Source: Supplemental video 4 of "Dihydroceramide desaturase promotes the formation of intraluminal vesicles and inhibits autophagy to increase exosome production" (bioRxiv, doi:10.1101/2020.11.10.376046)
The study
The authors express exosome markers in the dorsal half of Drosophila larval eye imaginal discs and test how the dihydroceramide desaturase Ifc (human DEGS1) affects exosome production.

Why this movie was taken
It is the control for a matching light-sheet movie of a disc overexpressing Ifc(WT)-mCherry. The live eye imaginal disc, imaged ex vivo, expresses GFP-CD63 (exosome marker) and the control protein mCherry-CAAX. In this system the Dorsal-Eye Gal4 driver is used for expression. One greyscale panel is shown, presumably GFP-CD63; the channel is not labelled. Methods: Bessel-beam light sheet, 25X detection, 30 frames per time point, 30 ms exposure, 300 x 300 µm area. Time interval and total duration are not stated and no clock is printed. It is unclear whether successive frames are time points, focal planes or both. The scale bar reads 100 pixels; its length in µm is not given. The parts of the tissue are not labelled.

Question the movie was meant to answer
What GFP-CD63 puncta, if any, can be seen in and around a living control disc, and how do they behave during the recording?

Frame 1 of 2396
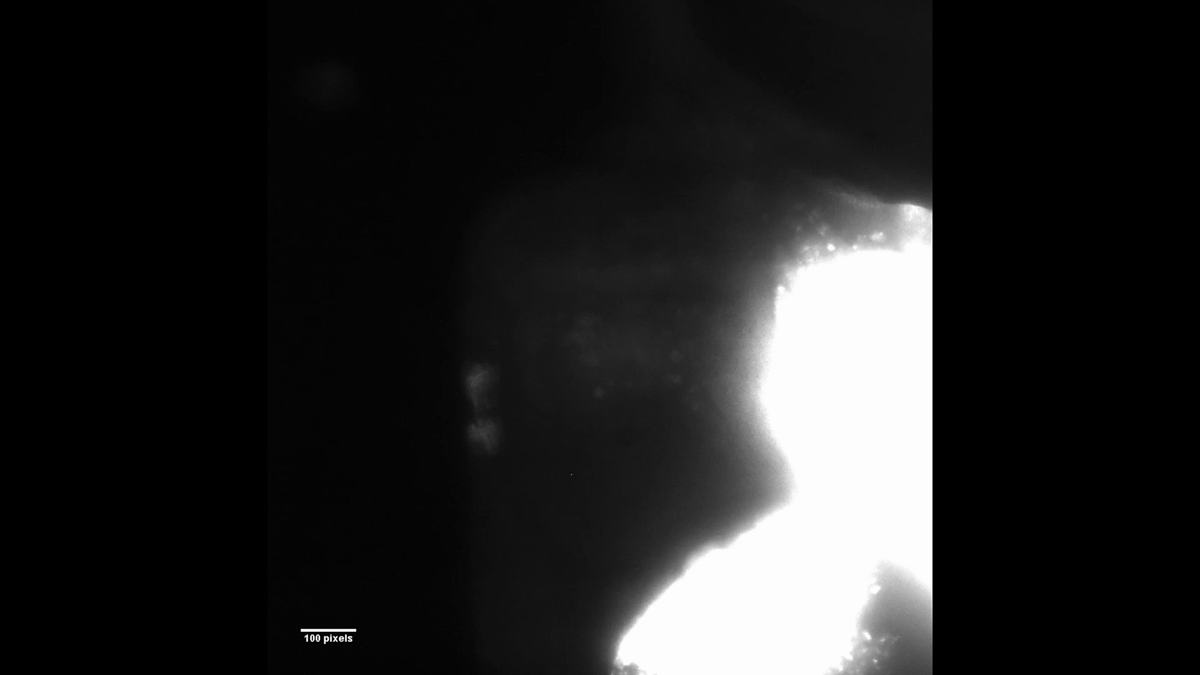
The eye imaginal disc is a folded epithelial sac that will form the adult eye, and here its dorsal cells are driven to make GFP-CD63. CD63 is a tetraspanin that cycles through the plasma membrane and endosomes and is sorted into the small vesicles that bud inside multivesicular bodies. Those bodies either fuse with lysosomes, where the cargo is degraded, or with the plasma membrane, releasing the vesicles as exosomes. Ceramide promotes this inward budding in several, though not all, cell types [PMC9735581], and Ifc makes ceramide from dihydroceramide. This control disc carries membrane-targeted mCherry-CAAX instead of extra Ifc, so it should report baseline CD63 traffic.

At the start, a large block of tissue, probably the dorsal expression domain, holds so much GFP-CD63 that the signal saturates and hides any endosomes within. Discrete puncta appear along two of its margins, consistent with CD63-rich endosomes, clustered vesicles or cell fragments; single exosomes are too small to resolve. The adjoining dim region lies within a faint tissue outline and is probably non-expressing disc. It contains a loose group of faint, blurred spots, two weak patches at its far edge and one tiny, sharp speck. The spots and patches could be transferred CD63, weakly expressing cells or autofluorescence. One frame cannot show whether any punctum is released or moving.

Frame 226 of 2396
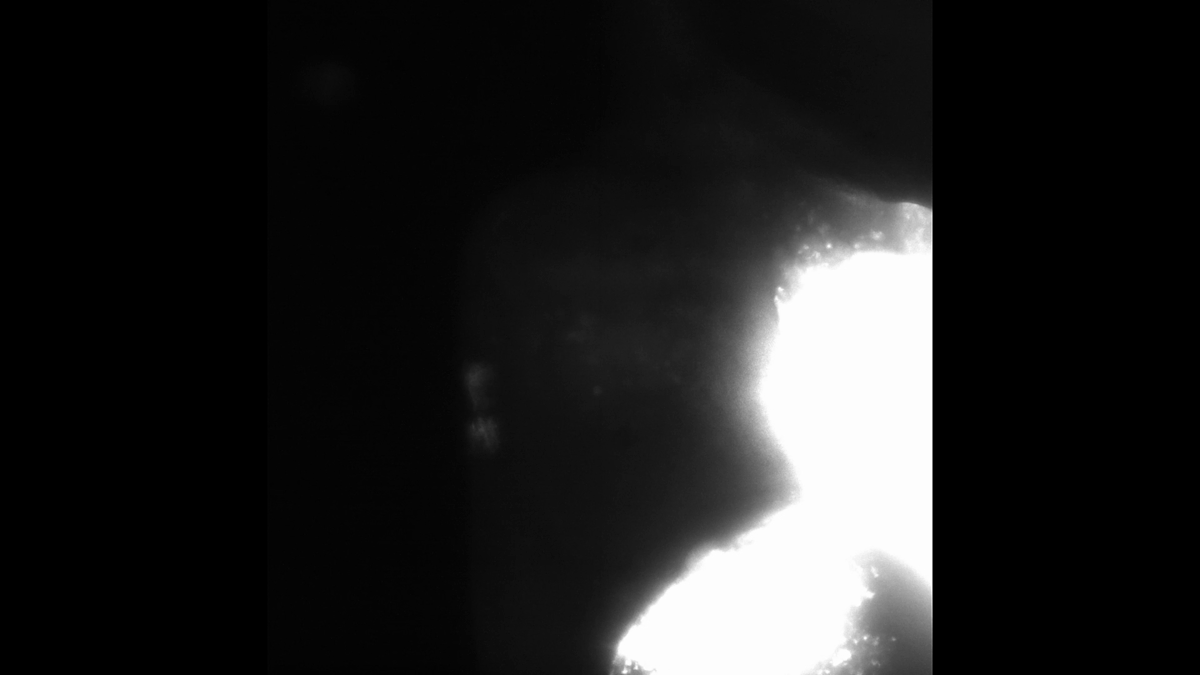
The control disc shows no clear release of CD63 over this interval: the puncta keep to the margins of the expressing tissue, and none can be followed out into the dim region. The tiny sharp speck seen there at the start is gone in the next distinct image, so it cannot be followed as a particle. The cluster on the upper margin holds nearly the same arrangement, as expected for endosomes or clumped vesicles held in or against cells rather than drifting free. On the opposite margin the saturated tissue edge draws back slightly and more puncta stand out beside it, probably bodies that the glare had hidden rather than newly made ones.

The notch in the domain shifts slowly in one direction, while the faint spots and far-edge patches dim and the lower patch looks more streaked. Tissue relaxation, bleaching or a gradual change of focal plane could each contribute. The smooth progression argues against a repeating sweep through 30 planes, but does not rule out one slow sweep, so the apparent gain and loss of puncta cannot yet be read as traffic.

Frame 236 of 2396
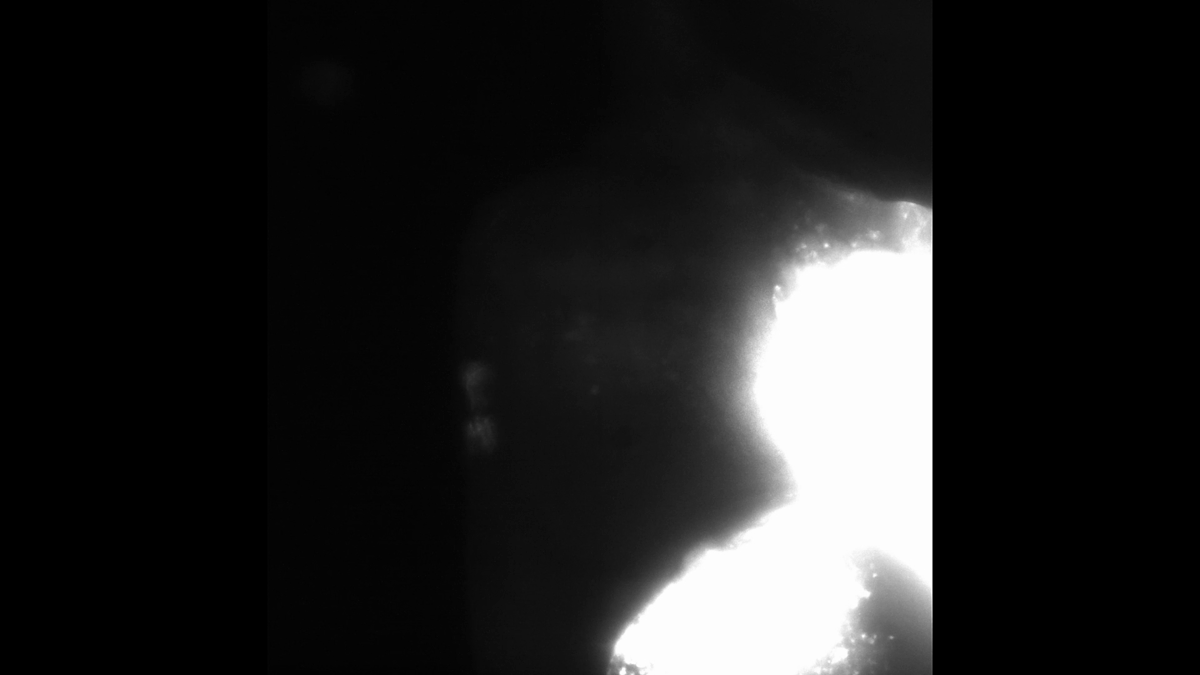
The control disc still shows no export of CD63: its labelled bodies are carried along with the tissue rather than moving through it. The puncta on both margins, the faint spots in the dim region and the weak far-edge patches all shift slightly the same way, and the puncta largely keep their spacing. Vesicles under motor transport or diffusing freely would change neighbours, so a shared shift points to drift of the whole disc or a slow change of plane. This makes the local relaxation suggested earlier less likely as the main cause.

The saturated edge around the notch advances slightly more than the puncta do, and a small body beside the upper margin changes from a streak to a rounder, hooked shape. Both fit a curved epithelial fold being viewed at a slightly different depth, though slight tissue deformation is possible. The stable clusters are probably endosomes or vesicles held in or against cells, but this cannot tell which side of the membrane they occupy.

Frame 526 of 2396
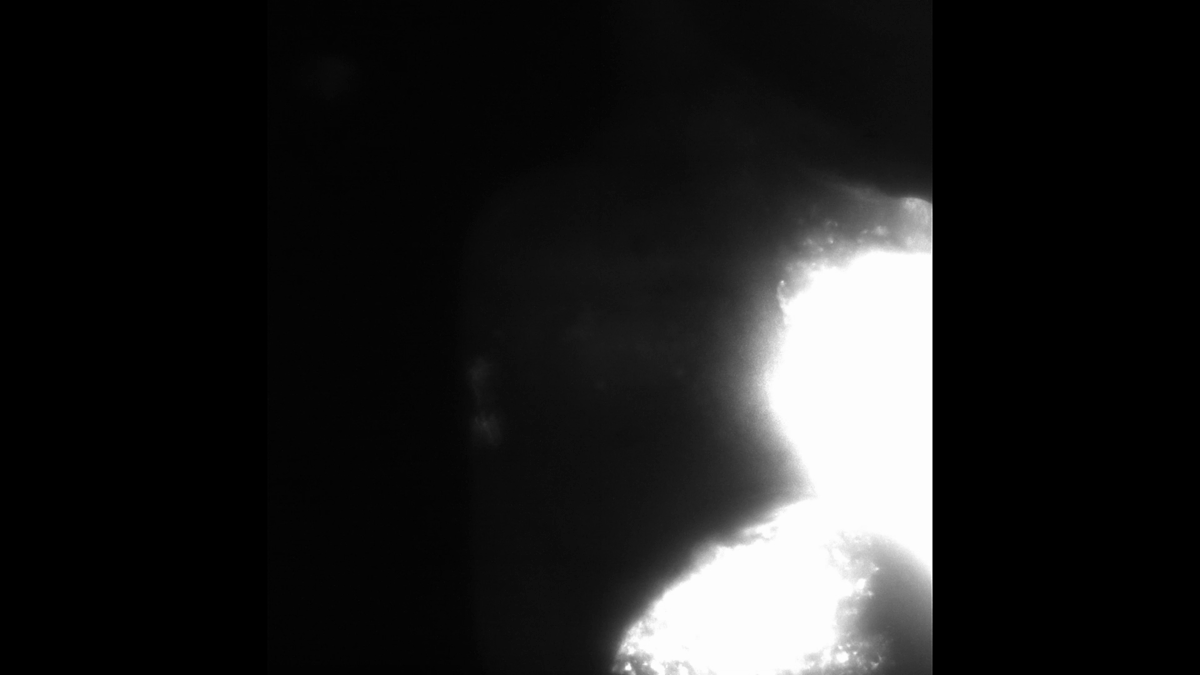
The control disc still shows no visible release of CD63. Its labelled bodies stay with the tissue while the glare around them recedes. The upper-margin cluster, the hooked body beside it, the faint spots in the dim region, the lobe bodies and the far-edge patches move together: they first continue the shift just seen, then turn back past where it began. A reversal shared by separate parts of the disc points to motion of the whole sample rather than vesicle transport. The saturated edge at the notch advances slightly with them, then withdraws steadily and farther than the puncta move.

In the lower lobe, saturation retreats from both margins and uncovers clustered bodies. Drift alone would not thin the glare on both sides, so falling GFP signal or a shallower slice through the fold probably contributes; the dimmer far-edge patches fit either. Bleaching alone is unlikely, because some lobe bodies grow more conspicuous while others blur or fade, as expected if the plane is changing. The newly visible clusters are therefore probably existing CD63-rich endosomes or clumped vesicles, although new endosome formation cannot be excluded.

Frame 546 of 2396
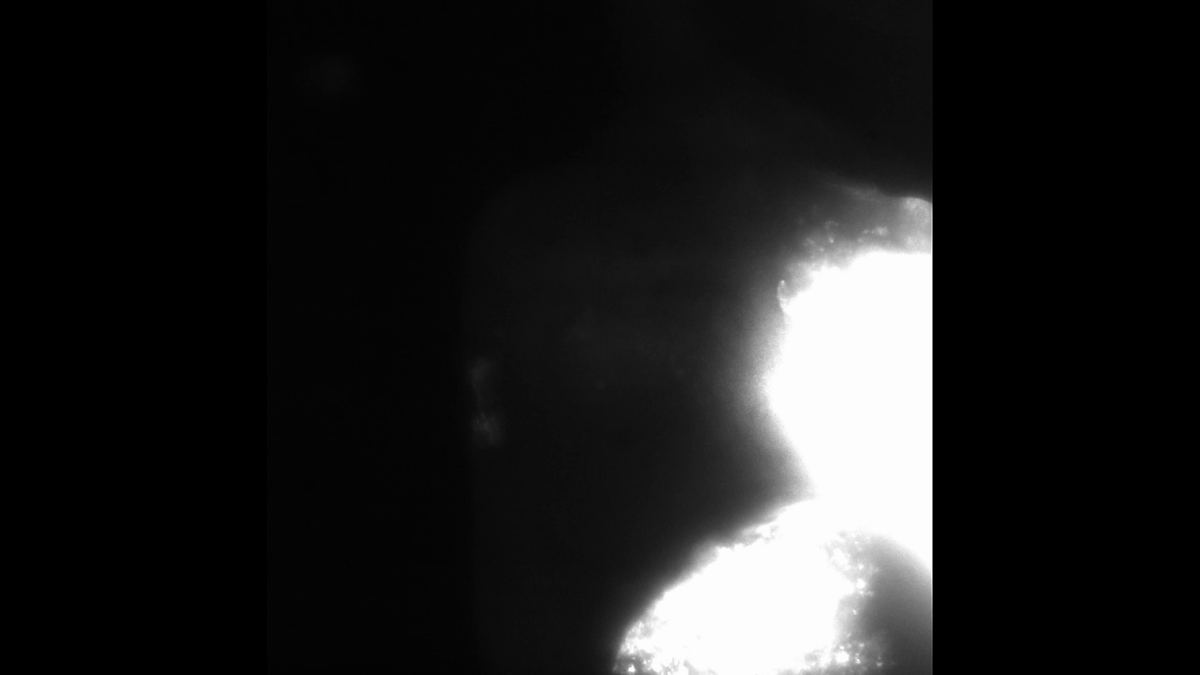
The control disc is almost unchanged over this short interval, and no CD63-labelled body leaves the expressing tissue. One image in between shows the dark surroundings suddenly brighter, and the next image is back to normal. Because the rise includes areas outside the tissue, it is stray light or a detector fault rather than a burst of GFP-CD63.

The upper-margin cluster and the hooked body beside it keep their places, and the faint spots in the dim region barely move, so these bodies still behave as material held in or against cells. The saturated edge at the notch is also nearly still, so the withdrawal of glare seen earlier has no clear continuation here.

The inner margin of the lower lobe differs slightly: its brightest body stays put while smaller neighbours change in prominence and outline. Endosomes jostling locally could do this, but the streaks in the lower far-edge patch also alter their pattern, so a small change in focal depth is at least as likely. None of these bodies follows a path that would show directed transport, fusion or secretion, though release of single exosomes would go undetected.

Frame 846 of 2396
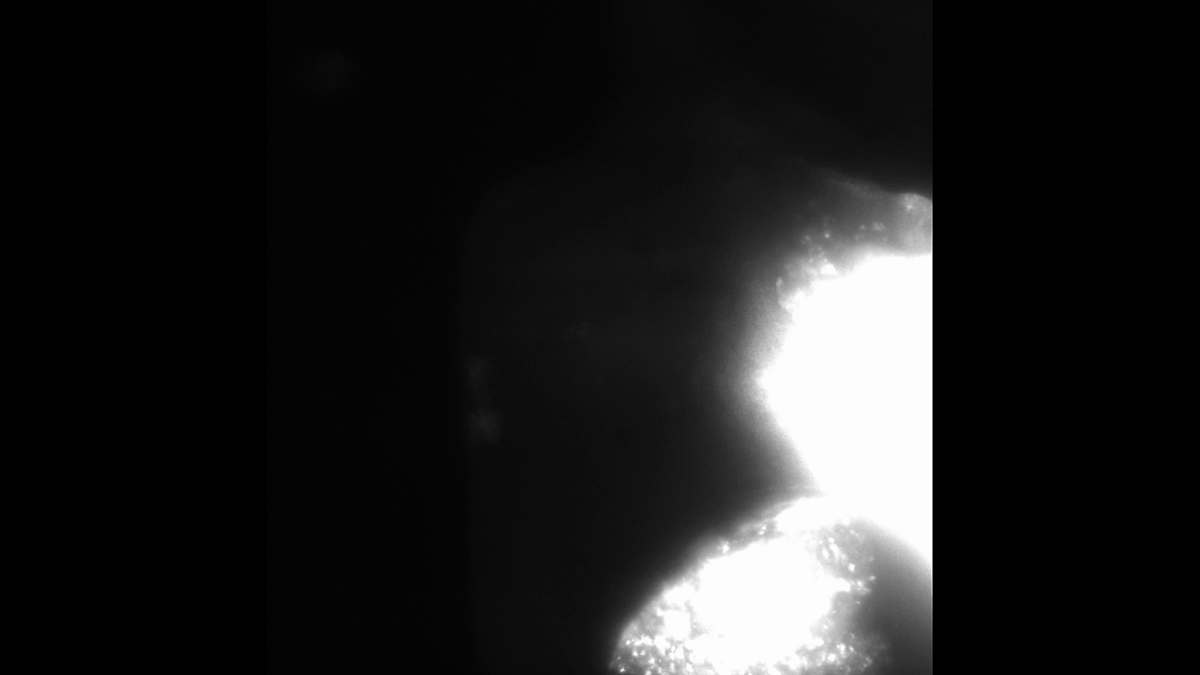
The control disc's lower lobe now shows many discrete CD63-rich bodies along both margins, while its core is still saturated. This fits cells holding much of their CD63 in endosomes, multivesicular bodies or lysosomes. Saturation withdraws gradually from both lobe margins, resolving compact bodies of different sizes, some probably clusters. This gradual unmasking favours existing compartments over a burst of synthesis or secretion.

The glare does not retreat everywhere. The main block's tip at the notch first withdraws, then advances beyond its starting point before easing back, while the lobe thins throughout, so uniform bleaching is a poor explanation. The lobe bodies, upper cluster and far-edge patches sway the same way over a smaller distance, as if the whole sample rocks while the slice through the curved epithelium changes. The hooked body beside the upper margin loses its outline, and the far-edge patches and faint spots dim, also consistent with leaving focus, though bleaching may add to the dimming.

No labelled body can be followed from either margin into the dim region, so detectable export remains absent; dim single exosomes could still be missed.

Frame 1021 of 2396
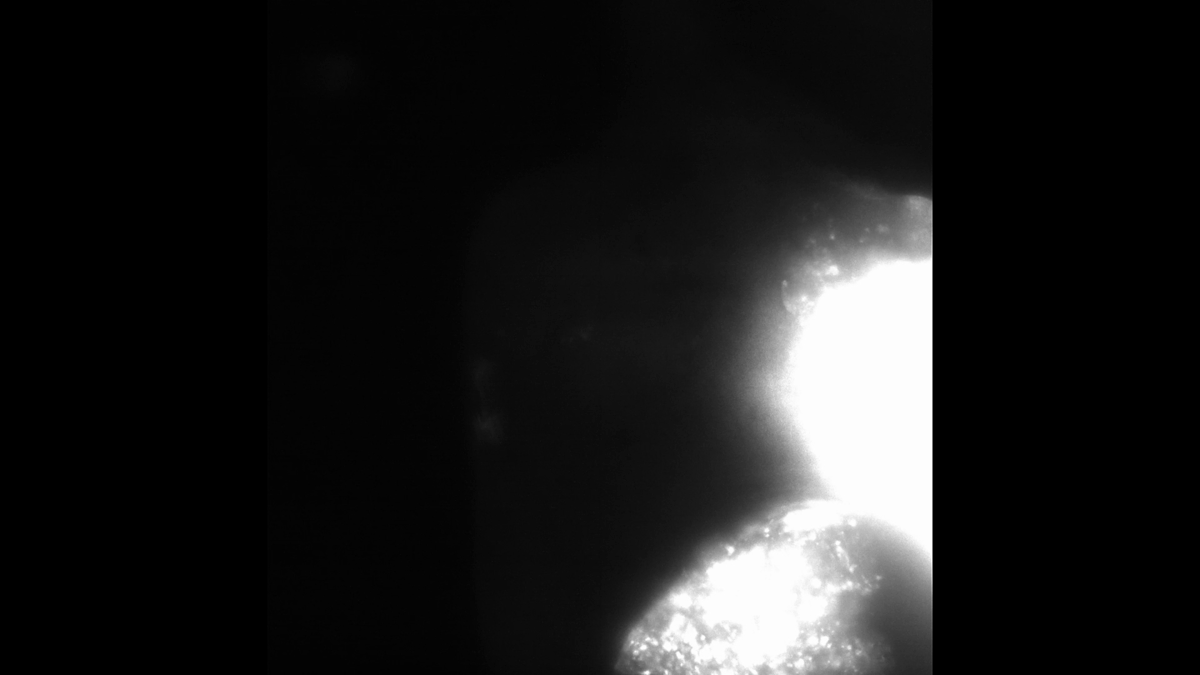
The control disc's lower lobe now shows CD63-rich bodies through its interior as well as along its margins, as expected if these cells keep much of their CD63 in endosomes, multivesicular bodies or lysosomes. The lobe's saturated area shrinks steadily, by about a third, and what remains of the core breaks into separate bright bodies. These are probably existing compartments emerging from glare.

The main block's blunt tip retreats gradually and rounds off, moving several times farther than nearby puncta. Meanwhile the upper cluster, lobe bodies and far-edge patches share a small shift, so drift continues but cannot explain the whole retreat. The hooked body regains its outline and the faint spots sharpen slightly, which bleaching cannot do; their earlier fading was therefore probably at least partly loss of focus. A changing depth through the folded epithelium remains the best explanation.

No CD63 body can be followed into the dim region. The sharpened spots there were already present and are not evidence of new export.

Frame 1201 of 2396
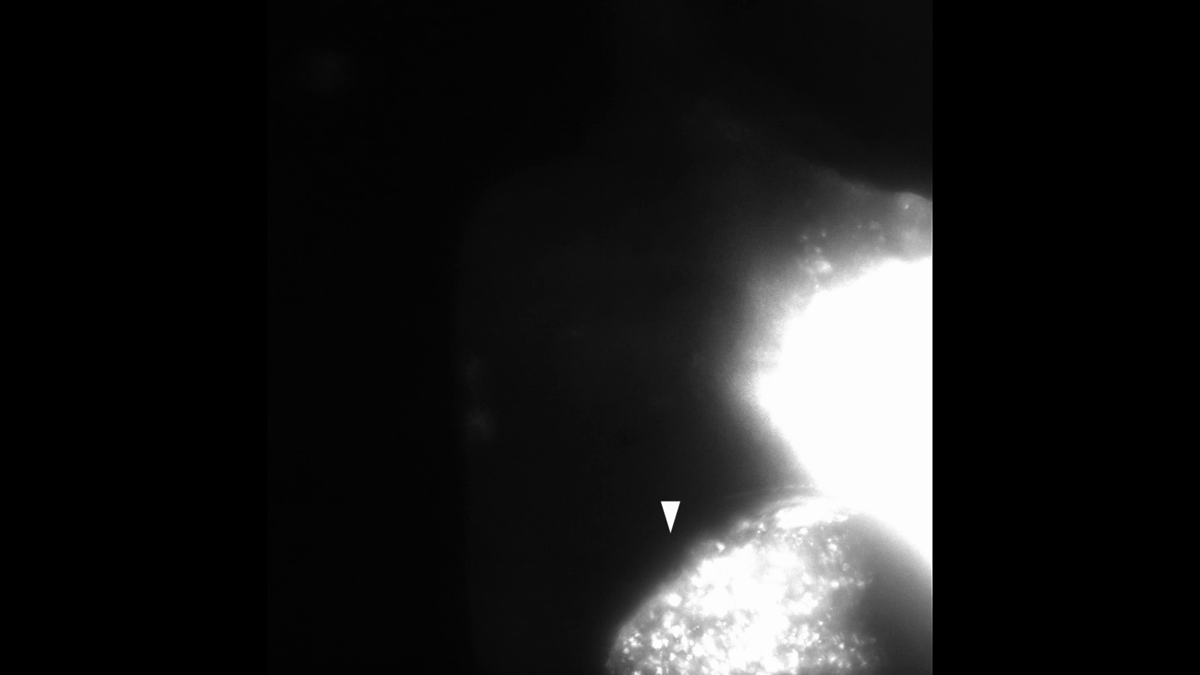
The control disc still keeps its traceable CD63 in or against the expressing tissue, but a small bright body shows up just off the lower lobe's outer margin. The authors' arrowhead appears late in the interval and points to this place. The body lies just beyond its tip in only one image, immediately before the interval ends, and is absent from the images on either side. A fast free vesicle cluster or debris particle crossing the plane could do this, but so could a detector hit; isolated one-image specks also occurred away from the lobe shortly before. It shows no path from the lobe, so it is not evidence of release.

Inside the lobe, more of the saturated core resolves into compact bodies, again consistent with abundant endosomes, multivesicular bodies or lysosomes. A faint, thin arc also becomes clearer just above the lobe near the notch, perhaps a membrane or the edge of an overlying cell layer.

The main block's tip reverses its earlier retreat, advancing and sharpening mainly late on, and moves farther than the shared drift of lobe, upper cluster and far-edge patches. The hooked body and faint spots fade again as it does so. This reversal favours changing depth through a fold, although slow tissue deformation could contribute.

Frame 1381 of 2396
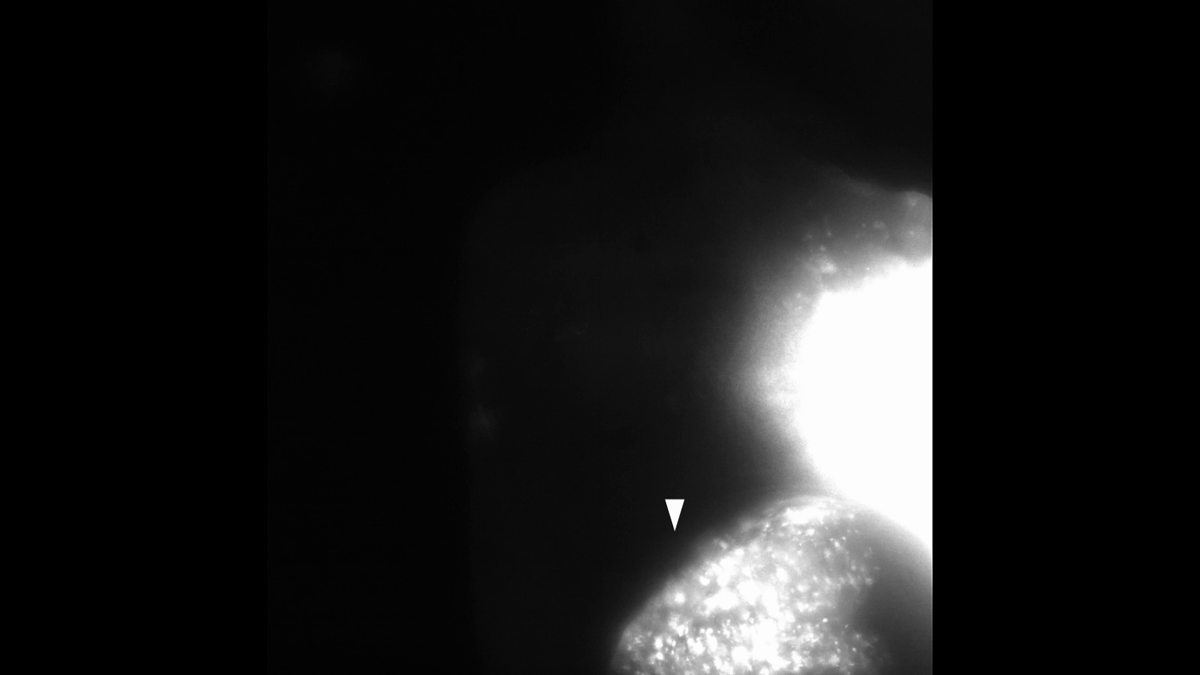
The control disc still keeps its visible CD63-rich bodies within or against the expressing tissue, and none separates from the lower lobe's outer margin into the dim region. The arrowhead stays near the place where the brief bright body appeared and follows the lobe's small drift, but nothing can be seen beneath it in any image of this interval. It therefore marks where that body was, not a particle that can still be followed.

The lobe's saturated core thins further, leaving a dense population of compact bodies of different sizes that largely keep their arrangement. This again fits endosomes, multivesicular bodies or lysosomes held in cells, with no sign of them emptying outward.

The main block's tip barely moves at first, then retreats and rounds off, well beyond the shared shift of the upper cluster, lobe and far-edge patches. Meanwhile the thin arc above the lobe fades and a faint spot in the dim region sharpens slightly. Retreat accompanied a sharper spot once before, so focal depth is probably moving back and forth through the fold, weakening the idea of one slow sweep; some bleaching may add to the dimming core.

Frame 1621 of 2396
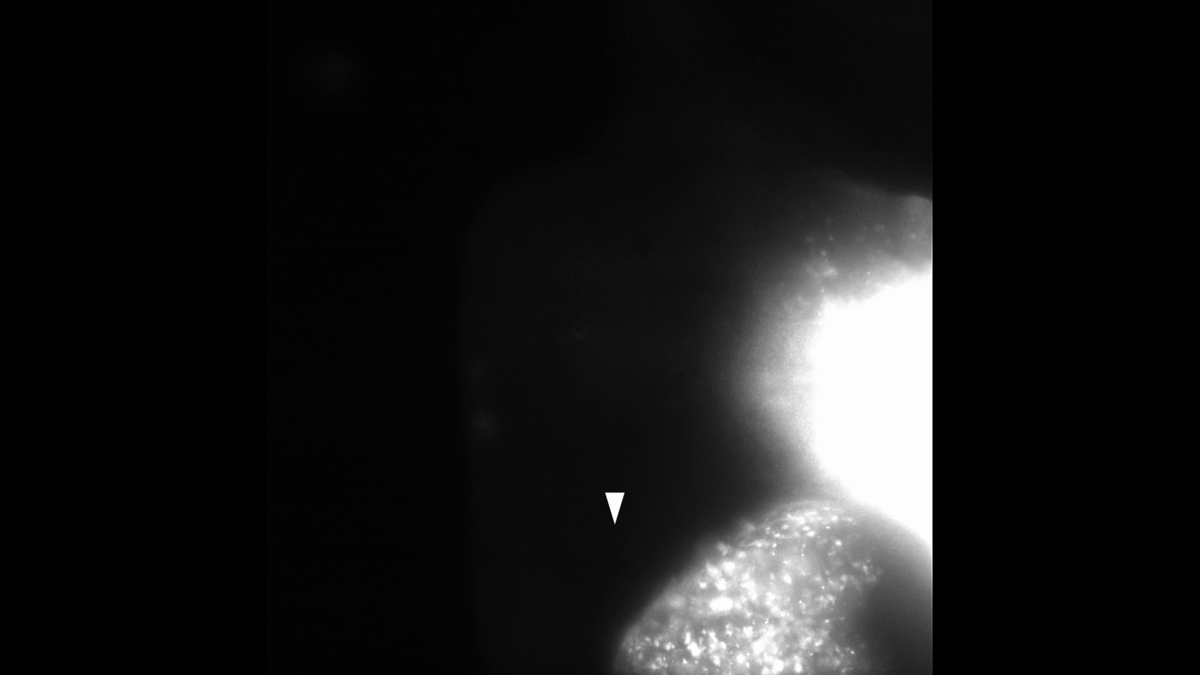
The control disc still keeps its traceable CD63-rich bodies in or against the expressing tissue, while the authors now mark a second brief speck, this time well away from the lobe. The arrowhead vanishes early, then reappears over the dim region and shifts toward the lobe much farther than the tissue drifts. A tiny sharp speck lies just beyond its tip in one image only, around frame 1497, with a fainter one nearby in that same image. Neither is seen before or after, although the arrowhead stays for many images.

Like the earlier body off the lobe margin, this speck could be a fast free particle crossing the plane. Its sharpness, its single-image life and similar specks outside the disc outline make a detector hit at least as likely. No track links it to the lobe, so neither release nor its source can be judged.

Within the lobe, the bright core keeps thinning, and compact bodies and fine streaks stand out under its margin, largely in place, as retained endosomal compartments would. The main block's saturated core withdraws gradually beyond the shared drift while one faint spot and the lower far-edge patch sharpen. That again supports a focal change through the fold, with bleaching possibly adding to the loss of glare.

